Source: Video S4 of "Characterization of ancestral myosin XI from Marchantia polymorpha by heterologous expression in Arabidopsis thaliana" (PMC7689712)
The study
The authors characterise the single myosin XI of the liverwort Marchantia, an actin-based motor protein, in vitro and by expressing it in Arabidopsis cultured cells and in Arabidopsis plants lacking several of their own myosin XIs.

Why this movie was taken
It belongs to a set comparing the cell interior in wild type, the quadruple knockout 4KO (xi-1 xi-2 xi-k xi-i), and 4KO plants expressing the liverwort protein. This one is taken to be 4KO without the liverwort protein, following the supplementary legends and main text; the online caption list, which appears shifted by one, names a different genotype (4KOR-XI-Kpro). It shows epidermal cells of the third leaf petiole by differential interference contrast (DIC), in greyscale, with no fluorescent marker. Single panel, one frame every 0.5 s, 60 frames (about 30 s), played at real time. Scale bar 10 µm; no printed clock.

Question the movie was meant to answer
What motion, if any, do the cytoplasm and visible particles show in petiole epidermal cells of this genotype?

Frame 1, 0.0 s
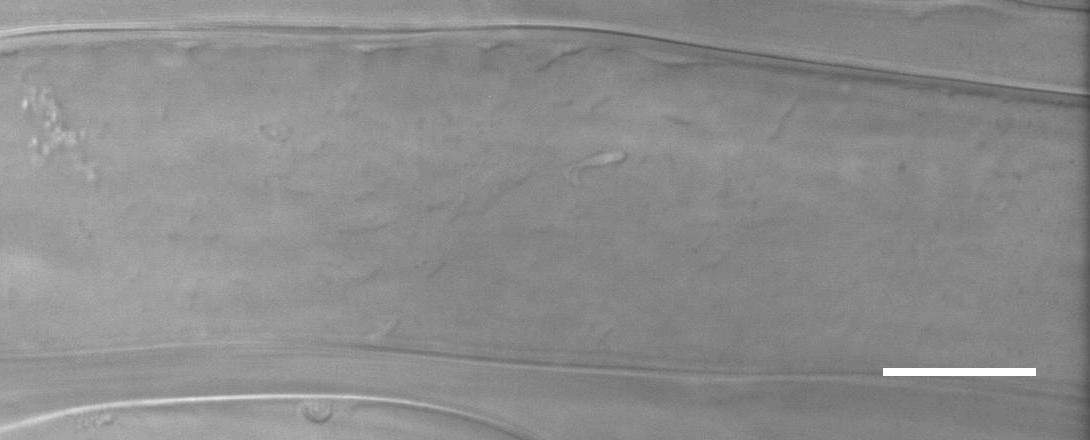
An elongated petiole epidermal cell fills most of the field, about 20 µm wide between its side walls and running out of view at both ends. In such cells a large central vacuole normally presses the cytoplasm into a thin layer against the wall, with occasional strands crossing the vacuole. Myosin XI motors walk along actin bundles in this layer, carrying organelles and endoplasmic reticulum; the moving cargo drags the surrounding fluid, and together this makes cytoplasmic streaming, which in higher plant cells can reach about 5 µm per second (PMC3437519).

This plant is very probably 4KO, lacking XI-1, XI-2, XI-K and XI-I. The online caption list does run one file out of step: the file it calls wild-type streaming actually shows ER and tagged myosin in a cultured cell, as the supplementary legend says. The movie asks how much directed transport remains without those motors and without the Marchantia myosin, since random jostling should persist either way.

At the start, a loose chain of submicrometre granules, about 6 µm long, sits at one end of the visible cell. DIC alone cannot identify them; they are probably small organelles or vesicles. Elsewhere the cortex holds faint short ridges, possibly cytoplasmic strands or ER, and one curved body about 4 µm long with a thin hooked tail. The cell looks intact, but a single frame cannot say whether anything is moving.

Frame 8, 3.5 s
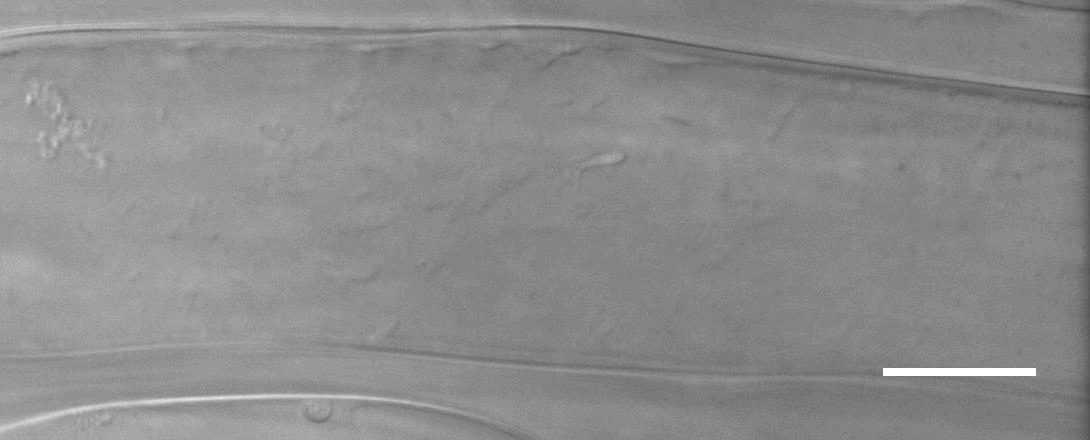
The granule cluster drifts slowly as one connected group, with no streaming visible around it. Over 3.5 s its near end shifts about 0.5 µm and its trailing granules about 1 µm, roughly 0.1 to 0.3 µm per second, along the cell and toward the nearer side wall. The granules largely keep their arrangement, so they are probably held together or embedded in the same patch of cytoplasm; individual motors carrying separate granules would be expected to scatter them. They also look crisper, probably because the cluster is moving through the focal plane.

The cortical ridges and the body of the curved structure stay in place, although its thin hooked end fades. That argues against bulk flow through this cortex, as expected if the main streaming motors are missing. The drift itself could come from residual myosins, weak fluid movement or diffusion of a loosely tethered aggregate; this short stretch cannot separate them.

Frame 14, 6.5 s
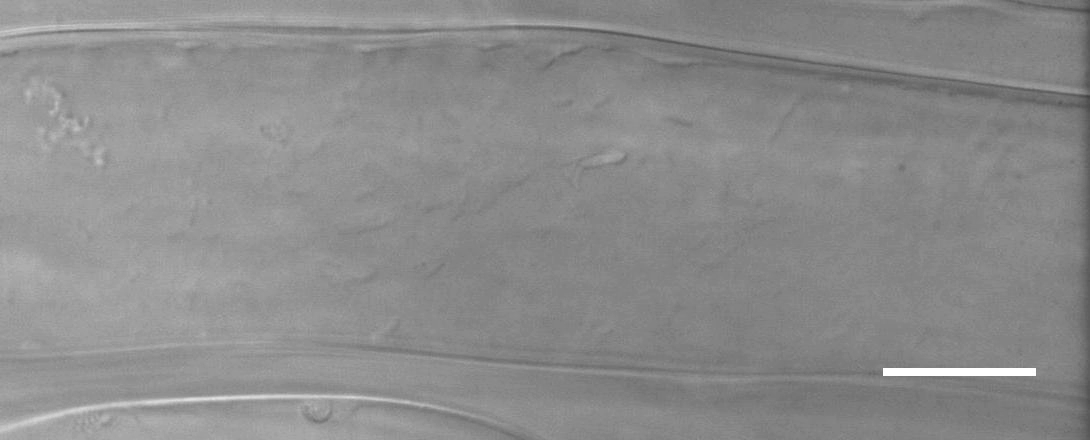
The granule cluster has almost stopped travelling and now mainly fluctuates in place. Over these 3 s its centre hardly moves, and its trailing granule shifts only about 0.2 to 0.3 µm, at most 0.1 µm per second. That is slower than the earlier drift and far below wild-type streaming.

Individual granules still shift slightly against one another. The side branch nearest the cell's midline and the brightest leading granule dim late in the interval, while the trailing granule becomes clearer, so parts of the cluster are probably moving through the focal plane rather than disappearing. No granule breaks away on a straight run. This favours thermal jostling within a tethered patch of cytoplasm over sustained motor-driven transport, though brief pulls by residual myosins remain possible.

The cortical ridges and the thick part of the curved body hold their positions, again showing no bulk flow. The curved body's thin tail is visible again, but as a straighter prong than the original hook, so this thin membrane or cytoplasmic process is probably flexing as well as passing through focus.

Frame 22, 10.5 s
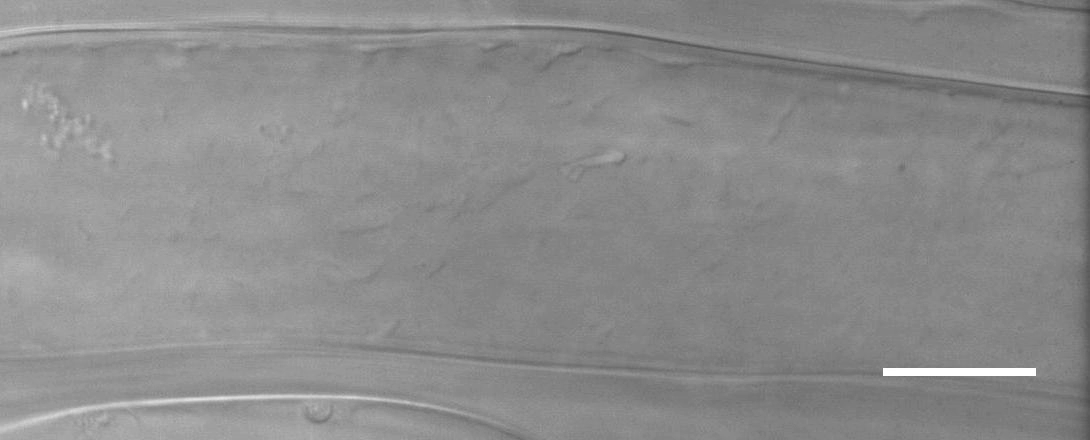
The granule cluster turns as well as bends, with little net travel, as expected if its granules are flexibly linked or confined in one patch of cytoplasm. Its middle strays by up to about 0.4 µm by 8 s, then comes back to within 0.2 µm of its starting place. The leading end moves about 0.7 µm toward the midline and the side branch about 0.5 µm. The trailing end ends about 0.6 µm away, further along the cell and nearer the side wall, mostly in the last second. The chain therefore rotates some 10° toward the cell's long axis. Flow carrying the whole patch would have shifted both ends the same way.

By 10.5 s the leading and side-branch granules are sharp again, supporting the earlier reading that they had left focus rather than dispersed. Thermal motion probably suffices to explain this, although a weak pull from a residual myosin or a moving actin filament could also shift one end.

The cortical ridges and the thick part of the curved body remain in place, so the cortex still shows no streaming. The body's thin tail, however, opens into a two-pronged fork, so this structure is reshaped locally without being carried along.

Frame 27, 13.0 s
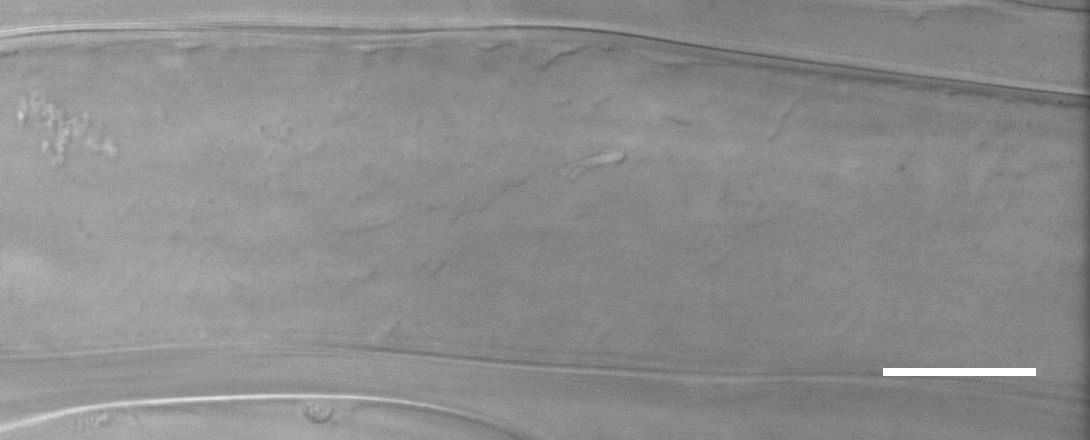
The granule cluster keeps turning as a connected group, so this is reorientation more than transport. Its leading end moves about 0.7 to 0.8 µm toward the midline, and the side branch follows by roughly 0.4 µm. The trailing end shifts about 0.4 µm outward and toward the nearer side wall. The chain therefore rotates some 10° while its length stays near 6 µm. Nearly half of the turn comes between 11.5 and 12.0 s, with smaller steps before and after.

Opposite movements at the two ends argue against uniform flow or a motor towing the whole cluster along actin. Thermal rotation of a flexible aggregate in fluid is the simpler explanation, though local flow or a brief pull by a residual myosin could also turn it. Such loose turning also raises the possibility that the granules float in the vacuole, rather than being embedded in cortical cytoplasm as suggested earlier; DIC cannot settle this.

The cortical ridges and the thick part of the curved body remain in place, so streaming is still absent here. The body's forked tail swings closer to the line of the body, another local change of shape without transport.

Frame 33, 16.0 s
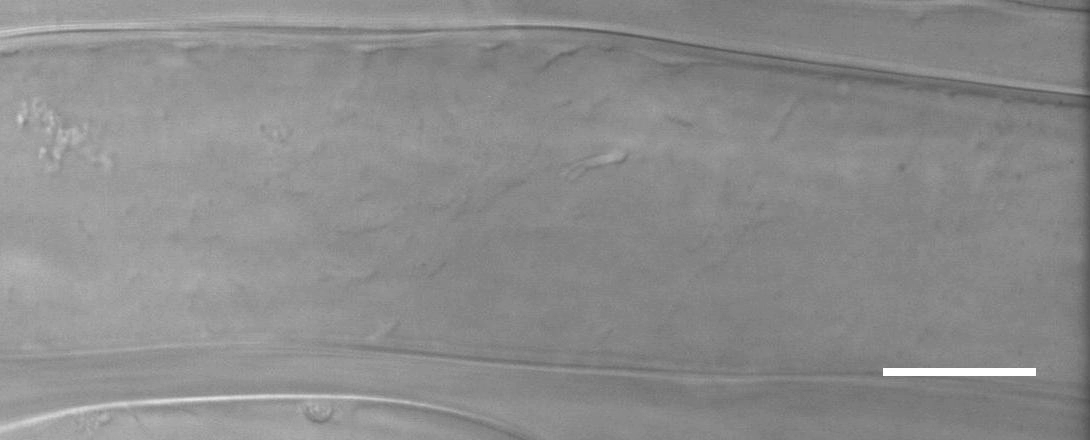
The granule cluster turns back and slips toward the cell's midline, undoing part of its earlier movement, as expected of random motion rather than directed transport. Its trailing end moves about 0.8 µm toward the midline, the middle and side branch about 0.5 µm, and the leading end about 0.2 µm. Because the trailing end moves farthest, the chain swings back by roughly 5°, while its length stays near 6 µm. The movement is uneven, and the leading end and side branch shift mostly after 15.0 s.

A motor towing the cluster along one actin bundle would be expected to keep a more consistent heading, so this reversal strengthens the case for thermal fluctuation of a linked aggregate. Weak local flow could still contribute, since all parts share a component toward the midline. The trailing granule blurs, probably by tilting out of focus.

The cortical ridges and the thick part of the curved body stay put, so any such flow is not streaming through the visible cortex. By 16.0 s the body's tail has become a straight two-pronged fork almost in line with it.

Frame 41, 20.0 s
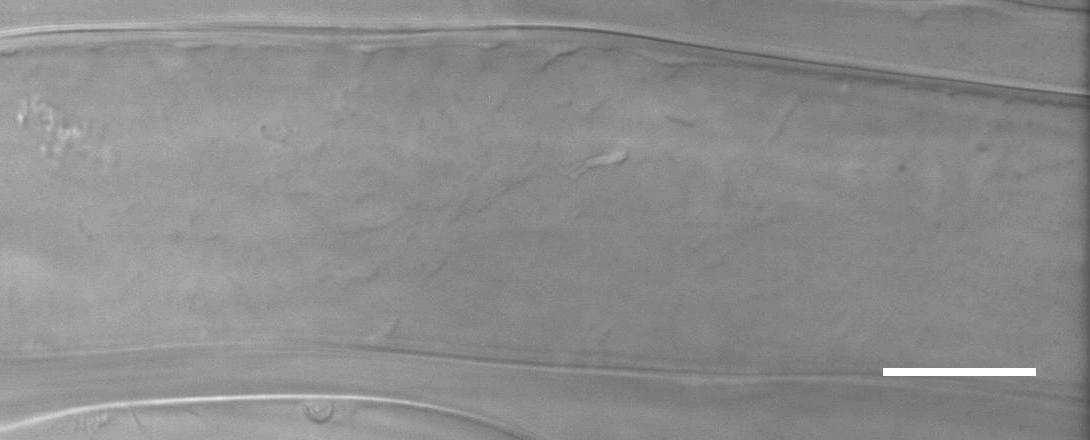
The granule cluster stays in place while its trailing end wavers, as expected of a flexible aggregate jostled by heat rather than hauled by motors. The leading end stays within about 0.3 µm, and the middle moves by only about 0.2 µm. The trailing end slips about 0.4 µm toward the midline by 17.5 s and holds there until 18.5 s. It then reappears up to 0.9 µm nearer the side wall by 19.5 s, leaving a net shift of roughly 0.4 µm over the whole interval. That last shift may reach nearly 1 µm per second, but the trailing granule and side branch dim together then, so part of it is probably tilting out of focus. A short pull by a residual myosin could also move one end, but no sustained run follows.

Meanwhile the cortex makes a new structure. Beside the nearer side wall, a thin strand about 1 µm long appears from about 16.5 s, slanting from the wall-side cytoplasm toward the midline, while ridges next to it stay as sharp as before. It could be an ER tubule or a fine cytoplasmic strand, extended by residual myosins, actin growth or membrane tension. The curved body also slides about 0.1 µm along the cell. The cortex is therefore locally active, although nothing streams through it.

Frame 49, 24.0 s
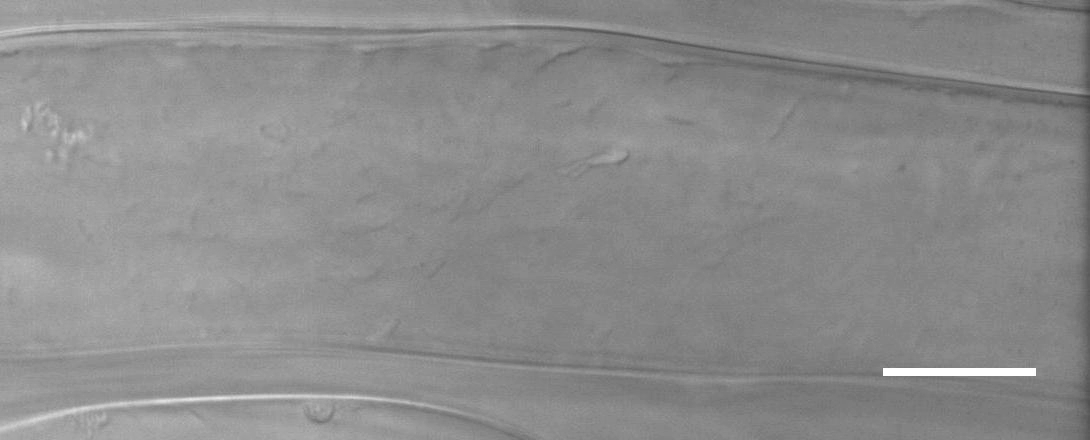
The granule cluster makes a short excursion along the cell and partly returns, so the linked group still fluctuates within a small region rather than travelling. By 22.5 s the leading granule, middle, side branch and trailing end have all moved in the same direction, by roughly 0.5 to 0.7 µm and mostly after 21.5 s. About half of that is reversed by 23.5 s. The cluster then slips about 0.2 to 0.3 µm toward the midline by 24.0 s, as the trailing end dims, probably by leaving focus.

The parts move together almost as one body, unlike the earlier rotations. Whole-body thermal motion of a linked aggregate or a weak local flow would do this; a brief pull on the aggregate by a residual myosin is not excluded. No granule leaves on a straight run and no heading persists.

The cortical ridges stay in place, so any flow around the cluster does not extend to the visible cortex. The new strand by the side wall lengthens to about 1.5 µm, and the curved body slides another 0.1 µm along the cell. In the adjoining cell a similar thin strand, about 2 µm long, disappears within about a second near 23.5 s, by retracting or leaving focus, while another beside it lengthens. Slow strand remodelling thus goes on in both cells without streaming.

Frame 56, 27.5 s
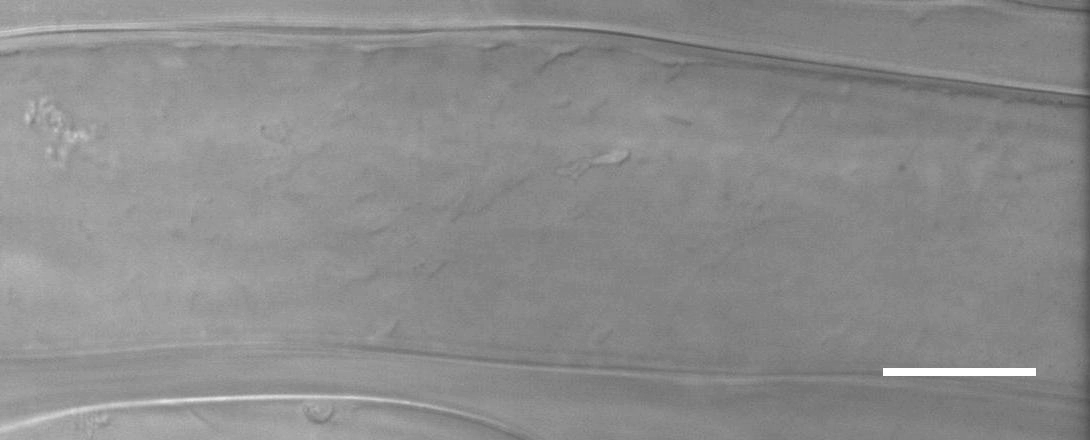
The granule cluster makes only small local movements, so this interval shows no sign of sustained motor transport. The leading end moves about 0.4 µm, back toward the nearer side wall, and the side branch about 0.25 µm, while the middle shifts only about 0.1 µm. The trailing end is too dim to place reliably. The granules keep their arrangement, with the side branch slightly clearer at the end, probably from a small change in focus.

At a few µm per second, streaming cargo could have travelled 10 µm or so in this time. Thermal jostling of a linked or tethered aggregate is enough to explain what remains, though occasional weak pulls by residual myosins are still possible.

The cortical ridges hold their positions, as expected without the main streaming motors. The strand beside the side wall continues to lengthen, reaching about 2 µm by 27.5 s at roughly 0.1 µm per second, and the curved body creeps slightly further along the cell. Such slow local extension suggests that ER or cytoplasmic strands can still be remodelled here, by residual myosins, actin turnover or membrane tension. One cell with one clearly mobile cluster cannot rule out transport elsewhere.

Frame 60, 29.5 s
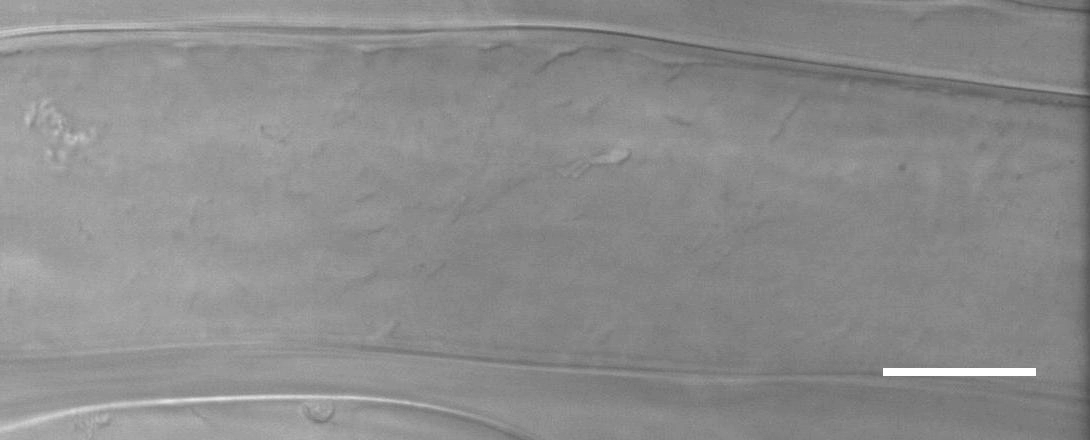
The granule cluster ends the movie much as it has behaved since the early drift, fluctuating with no sign of sustained transport. Its leading end and middle stay within about 0.2 µm over these 2 s. The faint trailing granule slips roughly 0.5 µm toward the midline and sharpens by 28.5 s, then blurs and is almost lost by 29.5 s. The side branch also dims slightly at the end, so both have probably tilted out of focus; nothing is seen to detach or run off.

Over about 30 s the cluster as a whole has shifted just under 1 µm, and its leading end about 1 µm toward the midline, through many small steps with reversals. Thermal motion of a linked or tethered aggregate probably explains most of this, with weak fluid movement or residual myosins possible contributors.

The ridges remain in place, so this cortex shows no detectable streaming. The curved body has slid only 0.3 to 0.4 µm since the start while its tail changed shape, and the new strand by the side wall persists. That is the picture expected of 4KO: bulk flow lost, slow local remodelling kept. This cell alone cannot show that the missing myosins are the cause.

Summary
Myosin XI motors normally carry organelles and ER along actin in the thin cytoplasm around the vacuole, and this moving cargo drags fluid into streaming. No streaming was visible in this petiole cell over 30 s. A chain of linked granules drifted about 0.5 to 1 µm by 3.5 s, then nearly stopped by 6.5 s. It rotated about 20° between 6.5 and 13 s, partly turned back by 16 s, and later wavered until 29.5 s, with one shared excursion of about 0.6 µm near 22.5 s. Granules sometimes dimmed, probably by leaving focus; none made a sustained run. The largest movement was the leading end's, about 1.7 µm between 6.5 and 16 s.

The cortex was not frozen. The curved body's hooked tail opened into a straight fork by 16 s, and the body slid 0.3 to 0.4 µm by the end. A thin strand appeared beside the side wall from about 16.5 s and grew to about 2 µm. Similar strands lengthened, and one vanished, in the adjoining cell. These changes are slow and local; nothing flows through the cortex.

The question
Largely answered for this cell. The cytoplasm shows no detectable streaming, and the only conspicuous particles move slowly, with reversals. The frames at 0.0, 6.5, 16.0, 24.0 and 29.5 s show the cluster turning and deforming but staying in the same part of the cell. In the companion recording that the supplementary legend assigns to wild type, about a tenth of textured patches move faster than 1 µm per second, some near 3 µm per second. The recording assigned to 4KO plants with the liverwort myosin also streams, with a similar fraction. Here almost none do. The genotype is very probably 4KO, because the contents of another file show that the online captions are one out of step. The cluster's squared displacement grows roughly in proportion to time up to 4 s, as random motion does, but random active forces could give the same result. One cell per genotype limits the conclusion that missing myosins cause the stillness.

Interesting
1. The granules stay linked while the chain bends and rotates, by about 20° between 0.0 and 16.0 s. They could be aggregated organelles left undispersed without motors, or material floating in the vacuole. The linkage is fairly certain; the identity is unknown. Organelle and tonoplast markers would test this, with aggregates counted across genotypes.

2. Slow remodelling survives without streaming: the curved body's tail reshapes and strands extend at roughly 0.1 µm per second. These could be ER or fine cytoplasmic strands moved by residual myosins, actin turnover or membrane tension. I am fairly confident of the change, since neighbouring ridges keep their focus. ER and actin markers with latrunculin would test it.

3. The cluster moves while nearby ridges hold position, so it is looser than the tethered cortex. Its apparent diffusion, about 0.01 µm² per second, is roughly tenfold slower than I would estimate for a free object of this size in watery sap. It is therefore probably tethered, close to a membrane or in viscous cytoplasm, but this is a guess. Z-stacks, plus tracking with and without actin or ATP inhibition, would separate confined diffusion from active motion.

